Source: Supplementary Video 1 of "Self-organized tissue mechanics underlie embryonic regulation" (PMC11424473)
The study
The authors combine live imaging, image analysis, mathematical modelling and mechanical or drug perturbations to ask how forces at the embryo margin, the border between embryonic and extraembryonic territories, relate to tissue movement and gene expression in the early epiblast disk.

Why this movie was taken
It sets unperturbed development beside a fluid-mechanical model. Top: a stage XI transgenic memGFP quail embryo in transmitted light (left) and membrane-bound GFP (right, green), with opening labels for territories, margin, anterior and posterior; scale bar probably 1 mm, as in the matching figure. Below left, experiments: tissue-flow trajectories from particle image velocimetry with the margin overlaid; velocity along the margin for six embryos (horizontal axis in mm, 0 = posterior); and a deforming grid averaged from six embryos. Below right, model: a diagram of its assumed links; predicted contractility (magenta), tension (green) and velocity (black); and the predicted grid. Grid colours: red contraction, blue expansion. The plots and grids cover t0 to t0+8 h; no clock is visible in the two frames seen.

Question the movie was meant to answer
How does tissue move and deform along the margin and across the disk over time, and how closely does the model match?

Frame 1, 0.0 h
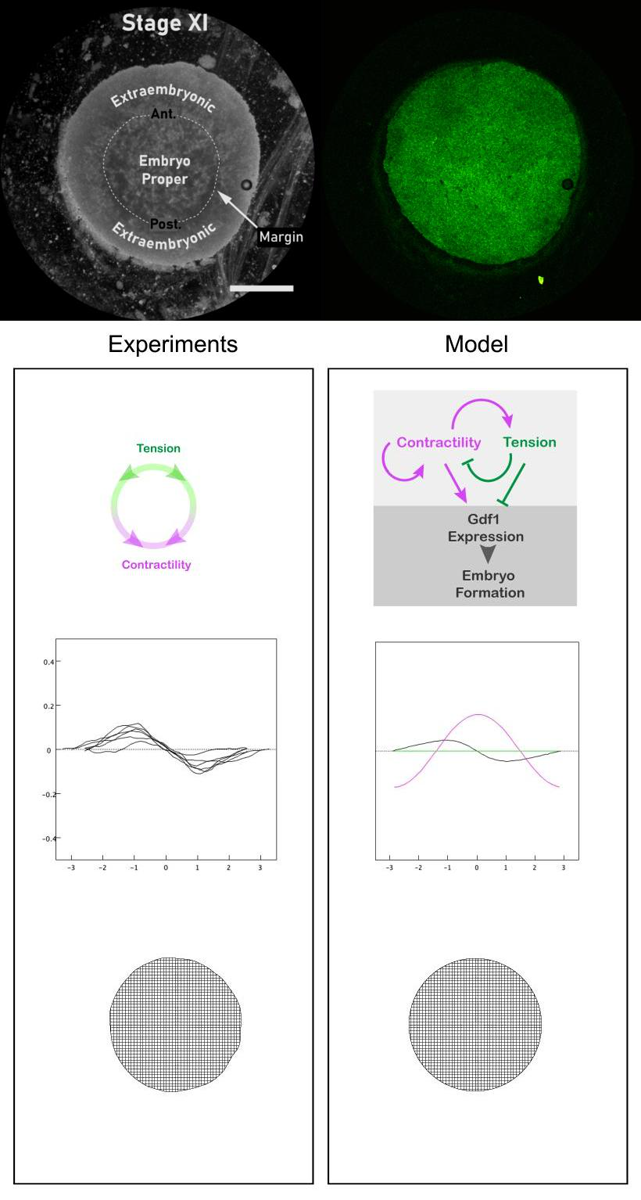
The quail blastoderm is a flat epithelial disk held at its rim to the inner face of the vitelline membrane, where in chick the edge cells are the only ones that adhere [PMC9490332]. It has a central embryo proper, an extraembryonic ring that spreads outward, and between them the margin. In work on avian gastrulation, actomyosin cables linking cells around this margin contract posteriorly while the anterior margin stretches, dragging the epiblast into two mirror-image vortices that bring cells to the site of the primitive streak. The posterior margin also expresses Gdf1, a TGF-β family signal (cVg1 in chick) that helps induce the streak [PMC4371885].

The model shown here proposes that contractility reinforces itself and raises tension, while tension suppresses contractility; contractility promotes Gdf1 and tension opposes it. Such feedback could let one region win and silence the rest, perhaps explaining how a disk normally makes a single axis. The movie tests the mechanical part, flow and deformation; Gdf1 itself is not imaged.

At stage XI the embryo still looks nearly round, with memGFP across the whole epithelium and no streak visible. Yet its symmetry is already broken: in the six embryos, velocity is mostly positive on one side of the posterior pole and negative on the other, so margin tissue is slowly converging there. The model starts comparably, with contractility peaking posteriorly and tension flat. Both grids are undeformed because this is their reference time.

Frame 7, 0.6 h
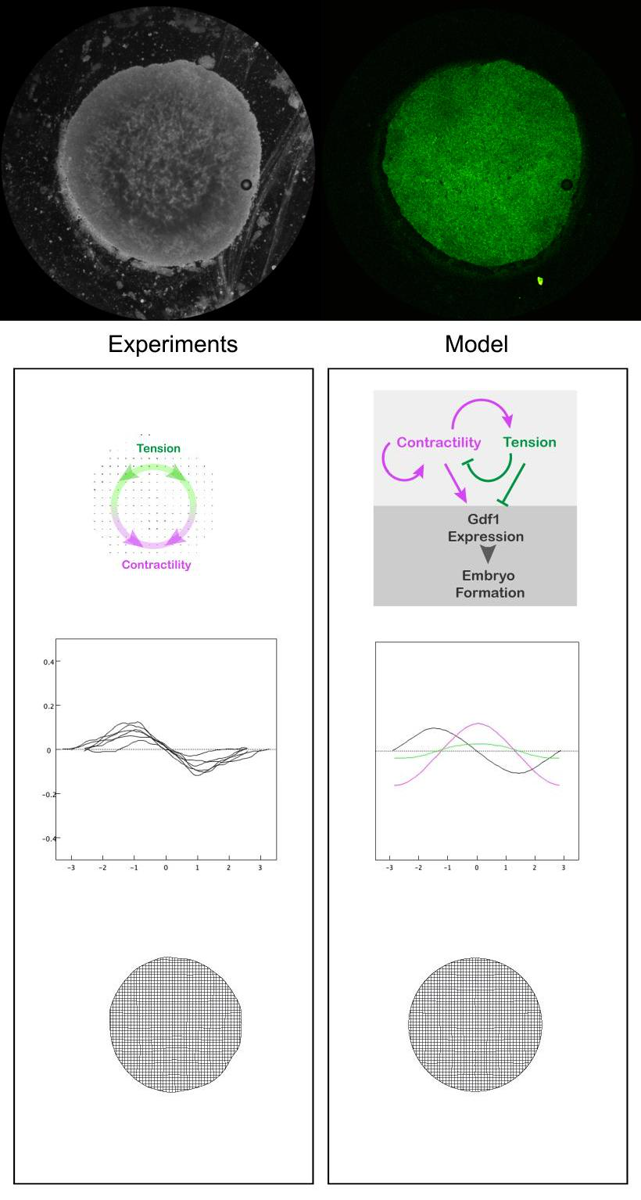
The margin has made only the first step of its movement: the opening image is held still, so probably about six minutes of tissue motion separate it from this frame. The posterior convergence is accordingly unchanged in all six embryos, peaking at about 0.04-0.12. Tissue paths appear as dots rather than streaks, and the averaged grid has grown by only about 1%, so flow exists but has not yet accumulated into shape change.

The model reorganises sharply within that same step. Its tension, flat at first, rises slightly posteriorly and dips anteriorly, as expected if contractile tissue loads its own neighbourhood before the pull is shared around the ring. The posterior contractility peak falls from about 0.16 to 0.12, consistent with tension restraining contractility, while predicted velocity doubles from about 0.05 to 0.10 and so reaches the measured range. A jump this abrupt is probably the model settling from its imposed starting profile rather than a prediction of embryonic pace.

With the labels gone, the central disk looks mottled in transmitted light, probably from hypoblast islands beneath the epiblast, with a smoother crescent posteriorly. No streak is visible.

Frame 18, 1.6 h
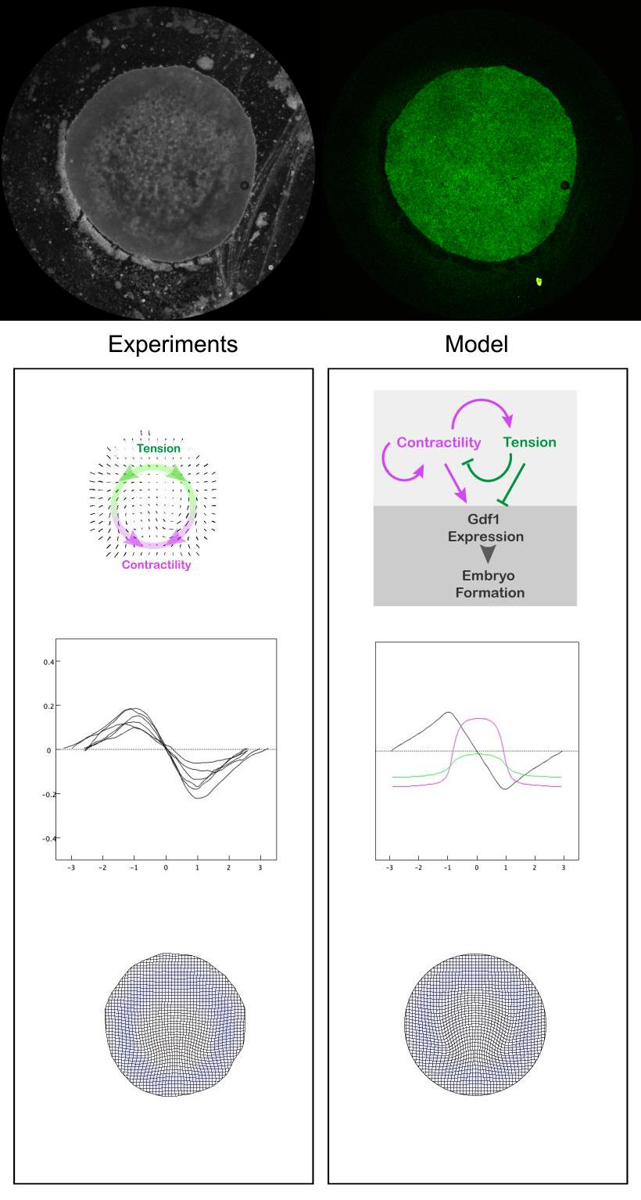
The posterior margin is now contracting faster, and the flow is beginning to deform the disk. In all six embryos margin tissue still converges on the posterior pole, but peak speeds have risen to roughly 0.1-0.2 in most, with the slowest near 0.06 on one flank and maxima about 1 mm to either side. Velocity falls steeply between these peaks, so shortening is concentrated there; the gentler anterior slopes indicate stretching.

The model reproduces this by splitting the margin into two states. Its contractility becomes a posterior plateau with steep flanks, so the earlier dip was transient and self-reinforcement now dominates. Tension falls all round but stays highest posteriorly, perhaps as tissue flow relieves stress.

Both grids have gained about 14% in area, mildly expanding in the outer ring and anterior embryo, and bend toward the midline. Peripheral paths point outward, consistent with extraembryonic spreading. The filmed embryo differs: it has lost about 7% of its area as its edge draws inward from a rim left on the membrane, probably because edge cells have lost their grip. Its own tissue hardly moves, at about 0.03 mm/h without clear flow toward the posterior pole, so it lags the plotted embryos. No streak is visible.

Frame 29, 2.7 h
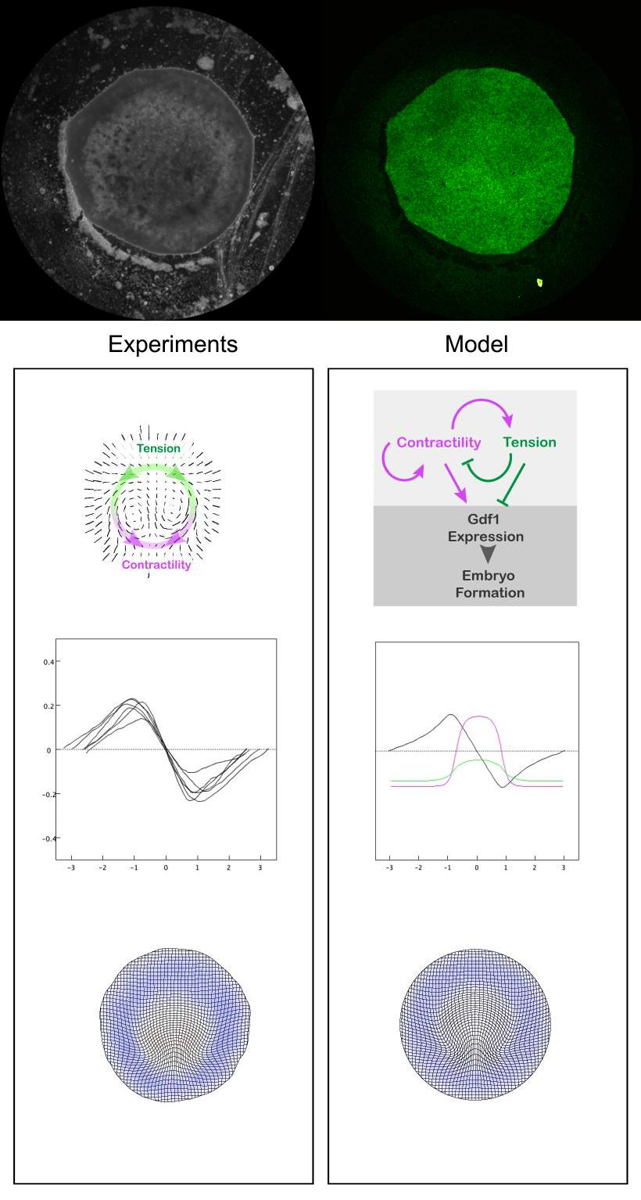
The posterior margin keeps shortening, and its sustained pull has already set the epiblast rotating as a pair of vortices. Across the six embryos margin speeds rise more gradually, peaking at about 0.1-0.24, with convergence still centred on the posterior pole. Paths inside the disk curl round a still centre on each side of the midline, more completely on one side than the other, while outer paths radiate outward. The averaged grid therefore expands strongly around its periphery, but its embryonic territory compacts slightly and its lines draw toward the posterior midline.

The model gives a similar pattern without going faster. Its contractile plateau narrows slightly and the velocity peaks move inward with its edges, probably because contractile tissue shortens and carries its own boundaries along. Tension keeps falling.

The filmed embryo lags. Its area is roughly a tenth below its starting value, and its outer edge stays detached posteriorly and becomes faceted, as if held taut between remaining attachments. Inside it, a one-sided stream of tissue beside the midline now moves anteriorly at about 0.1 mm/h while the flanks barely move, so its flow has begun without paired rotation. Its central territory stands out more clearly from the smooth outer ring, still without a visible streak.

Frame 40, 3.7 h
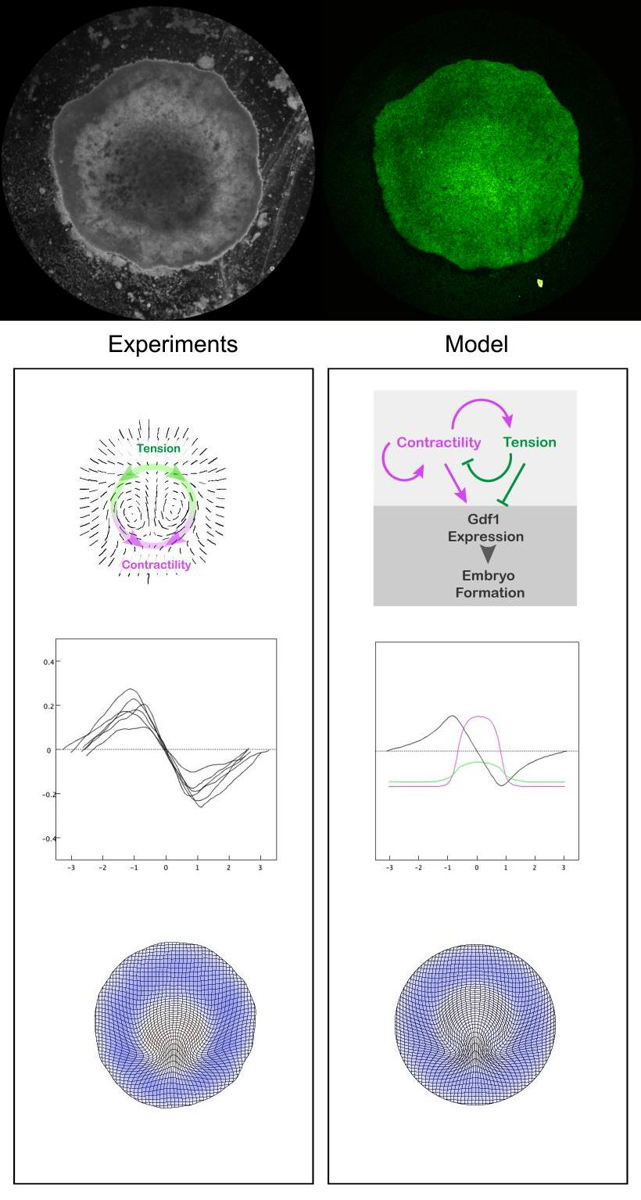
The margin's pull is at its strongest and the two counter-rotating vortices are now fully established, with longer paths closing into nearly symmetric loops either side of the midline. In the six embryos margin flow still converges posteriorly, with peaks of about 0.1-0.28; the fastest speed up a little while the slowest do not, so embryos share a pattern more than a pace.

The model has nearly settled. Its contractile plateau and velocity hardly change and tension drifts slightly down, so deformation grows mainly because steady flow accumulates. Both grids expand peripherally and crowd toward the posterior midline. In the measured grid, faint contraction covers at least as much of the embryonic territory as before and is somewhat stronger, which the model largely lacks; tissue there may be constricting as well as rearranging.

The filmed embryo now joins the same flow: both its flanks stream posteriorly at about 0.2 mm/h, the speed of the plotted margins if their units are mm/h, while the midline drifts anteriorly. Over the same interval its edge resumes spreading, and its area passes its starting value. The posterior edge advances as uneven lobes and largely closes the earlier gap, probably as edge cells regain their grip. memGFP becomes relatively brighter centrally, perhaps because the outer tissue thins as it spreads. No streak is visible.

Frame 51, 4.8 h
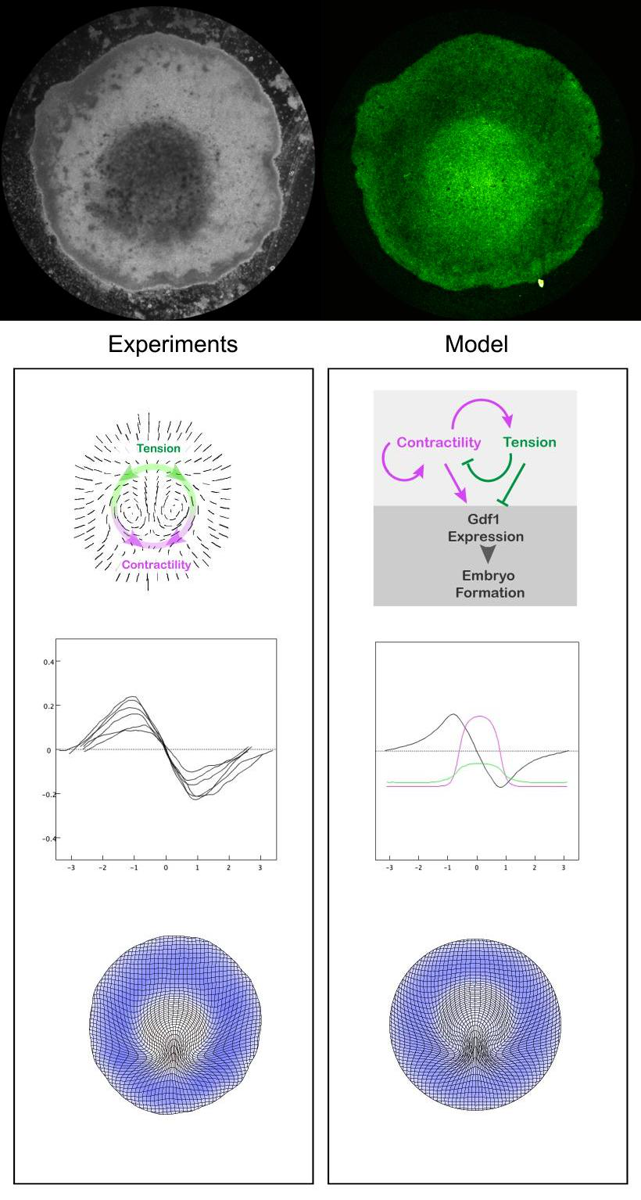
The margin's motor has passed its fastest phase, yet its steady pull keeps carrying tissue toward the posterior midline. The fastest of the six embryos slow slightly, from about 0.28 to 0.24, while the slowest barely change, and all still converge on the posterior pole. The paired vortices persist with paths of much the same length, and the averaged grid develops a dense knot at the posterior midline, where the streak is expected to form. The faint contraction spread across the rest of its embryonic territory fades, so convergence is becoming more local.

The model's contractility, tension and velocity are essentially steady, so its grid deforms by accumulation alone. It crowds tissue into two flanking lobes, with a shallow gap between them, rather than the more central measured knot, and does not reproduce the slight slowing.

The filmed embryo now spreads rapidly, its area growing by roughly half, far more than the averaged grid's 15% over the same interval, so it is making up its earlier lag, probably through renewed traction by edge cells. Its extraembryonic ring widens around a sharper, compact centre, and peripheral memGFP dims further, which supports thinning. No streak is distinguishable.

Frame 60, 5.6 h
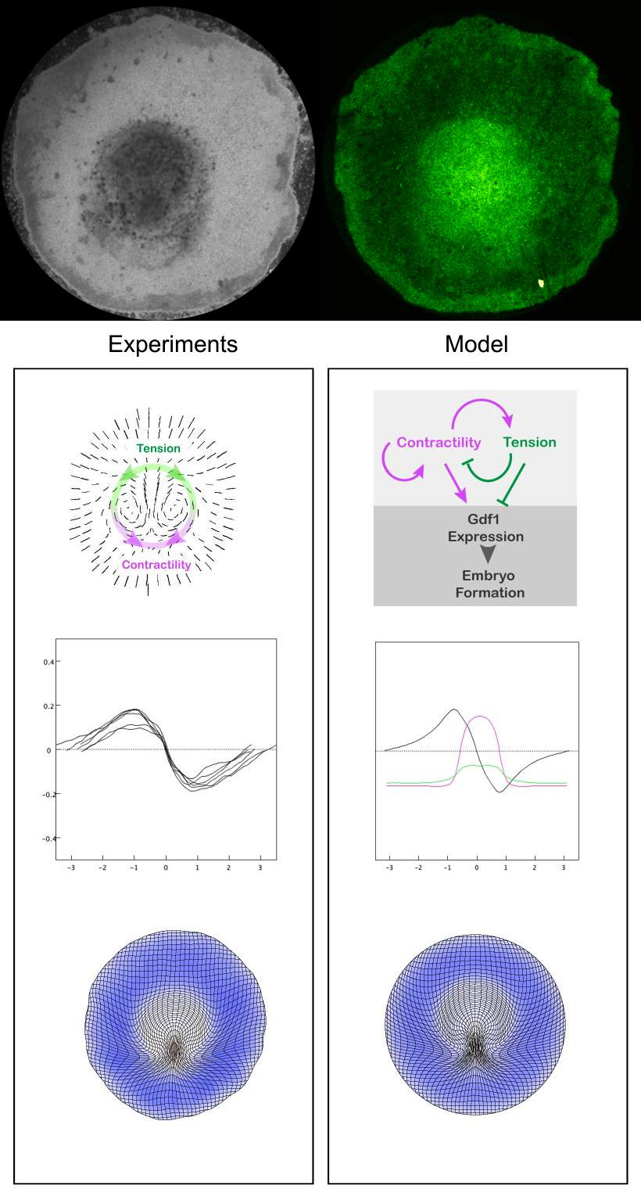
The margin is slowing, but its continuing convergence is drawing the posterior midline tissue into an elongated axis. The fastest of the six embryos fall from about 0.24 to 0.18 while the slowest hold near 0.1, so their paces become more alike. This supports the earlier reading that peak flow has passed, perhaps because contraction weakens or compacted tissue resists further shortening. The measured midline knot nevertheless darkens and lengthens anteriorly, with local contraction appearing at its core. Narrowing across the midline with extension along it is what early streak formation would produce, probably by cell intercalation, which this grid cannot resolve.

The model does the opposite with its pace: contractility stays constant but predicted velocity edges up, from about 0.17 to 0.19. Its two lobes now merge into a similar midline column, weakening the earlier contrast with experiment.

The filmed embryo keeps spreading quickly, its area growing by roughly a third. A patchy dark zone extends posteriorly from its centre, possibly reflecting hypoblast or thickened epiblast; memGFP still shows no definite streak.

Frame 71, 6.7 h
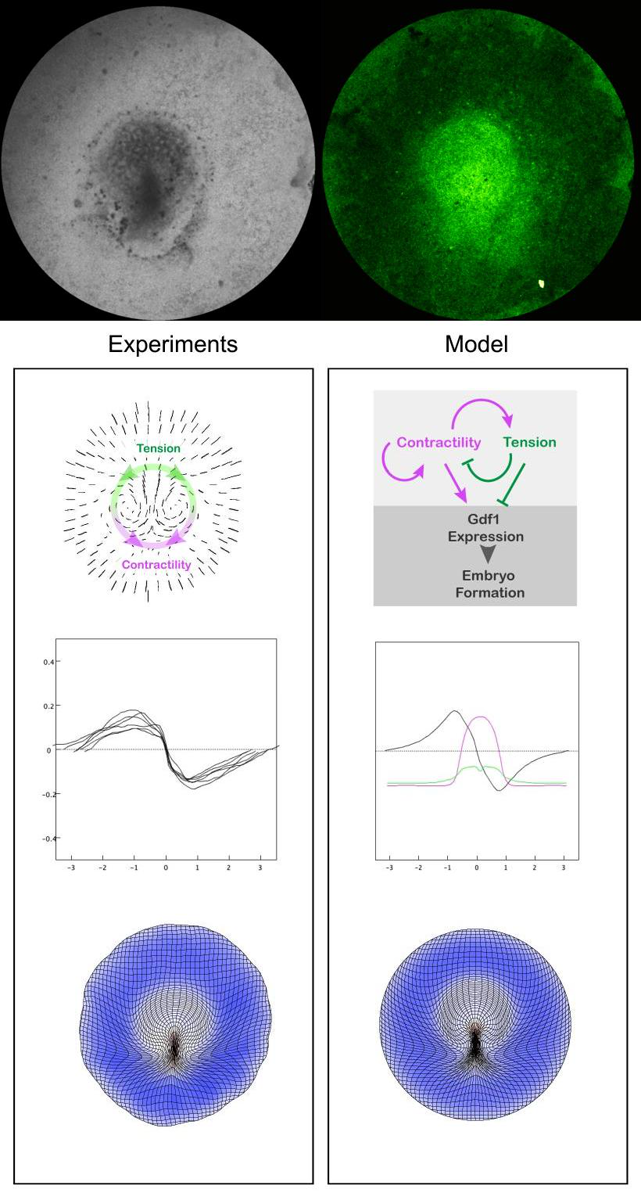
The epiblast's convergence is now producing a visible axis. In the filmed embryo, a diffuse midline density that first condenses at about 6 h sharpens into an elongated dark band running posteriorly from the centre, the first good candidate for the primitive streak. Converging, thickening cells are a likely cause, but bare membrane also looked dark and the extraembryonic ring bright in this illumination, so darkness alone does not measure thickness. The memGFP-bright territory also tapers posteriorly, but shows no separate streak.

Across the six embryos, most margins slow slightly, with peaks of about 0.1-0.18. Their steepest velocity change narrows around the posterior pole, so shortening is increasingly confined there, perhaps because contractile tissue has itself been drawn together. The measured midline knot accordingly becomes a thin, dense rod reaching anteriorly.

The model's column sharpens similarly under nearly constant contractility and velocity. A small posterior notch appears in its tension, possibly from local crowding or a numerical effect.

Meanwhile the extraembryonic tissue spreads beyond most of the imaging field, leaving only a lagging notch of edge in view, so its full area can no longer be judged.

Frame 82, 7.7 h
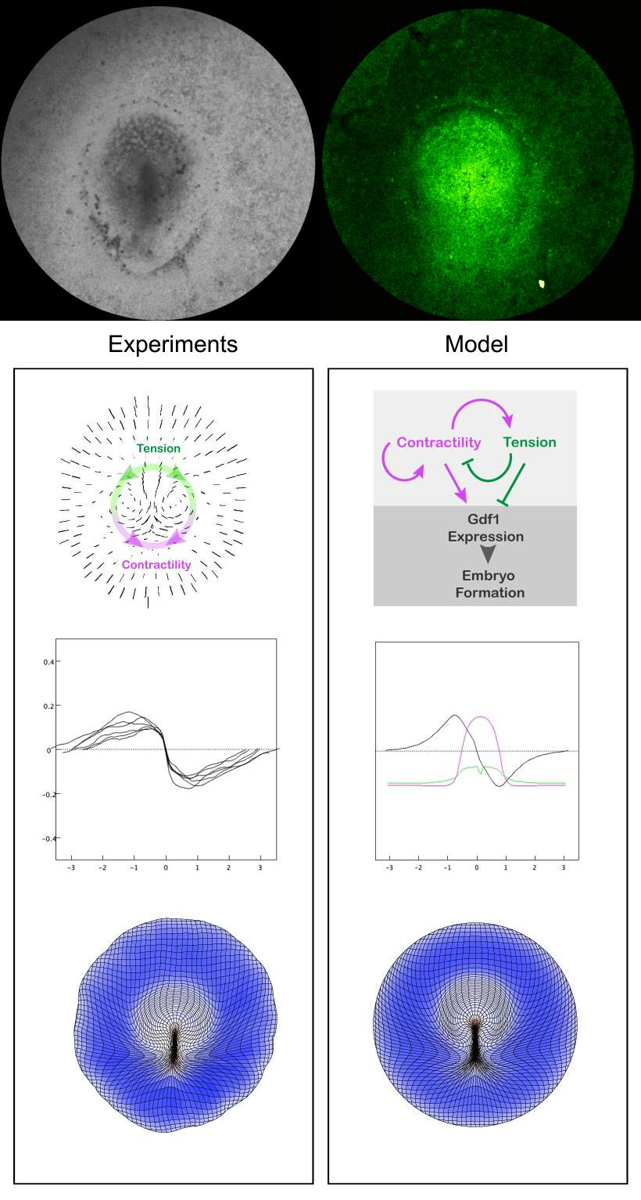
The epiblast keeps feeding cells into a narrow midline axis even though the margin's drive has levelled off. Peak speeds across the six embryos barely change, at about 0.1-0.17, but the reversal at the posterior pole becomes almost step-like, so convergence is now concentrated in a very short stretch of margin. The vortices lose their closed outlines, leaving mainly arcs that bend into the posterior midline. The averaged rod lengthens and darkens while the peripheral grid expands further, consistent with tissue narrowing across the midline and extending along it.

The model's column also sharpens, though it keeps a broader posterior base. Its velocity peak eases from about 0.18 to 0.16 with contractility nearly unchanged, so it now shows some slowing, later than the embryos did. The posterior notch in its tension persists.

In the filmed embryo, the dark midline band narrows by roughly a fifth and extends posteriorly, strengthening it as a candidate streak. The memGFP-bright territory lengthens from about 2.1 to 2.3 mm along the axis and narrows slightly at nearly constant area, making the embryo more pear-shaped. In chick this shape change depends on mesendoderm intercalation rather than on peripheral spreading [PMC12137940]. The last visible notch of extraembryonic edge spreads out of the imaging field.

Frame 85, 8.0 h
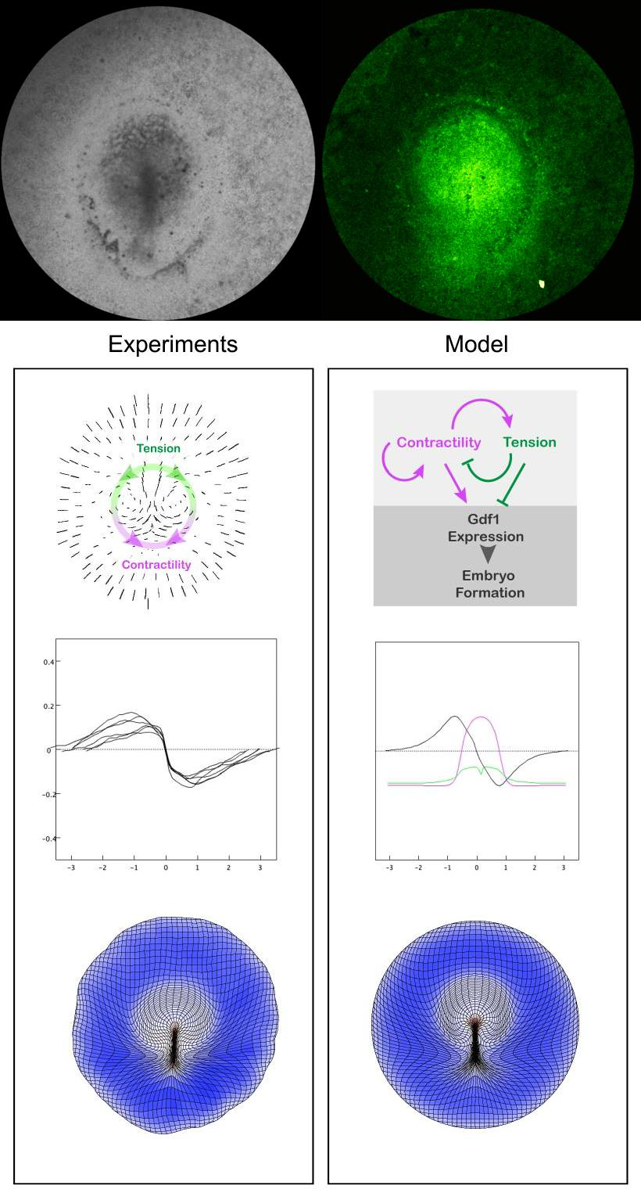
The embryo ends the sequence still converging: little changes in this short interval, so the axis is being extended by steady flow rather than a new burst of contraction. All six margins keep their sharp velocity reversal at the posterior pole, with peaks near 0.1-0.17, and the averaged midline rod lengthens only slightly. The model is almost stationary too and matches the rod, although its reversal remains broader than the measured one, so real shortening is more tightly localised than predicted.

In the filmed embryo, the core of the midline band looks a little narrower and better defined, strengthening the case for an early primitive streak. memGFP hints at a fine, dim midline line within the bright territory, possibly a shallow groove or cells leaving the focal plane, but it is close to the image grain.

Overall, the match supports a posterior contractile margin as sufficient to account for much of the flow. It does not by itself test the proposed control of Gdf1, which needs perturbation and expression data.

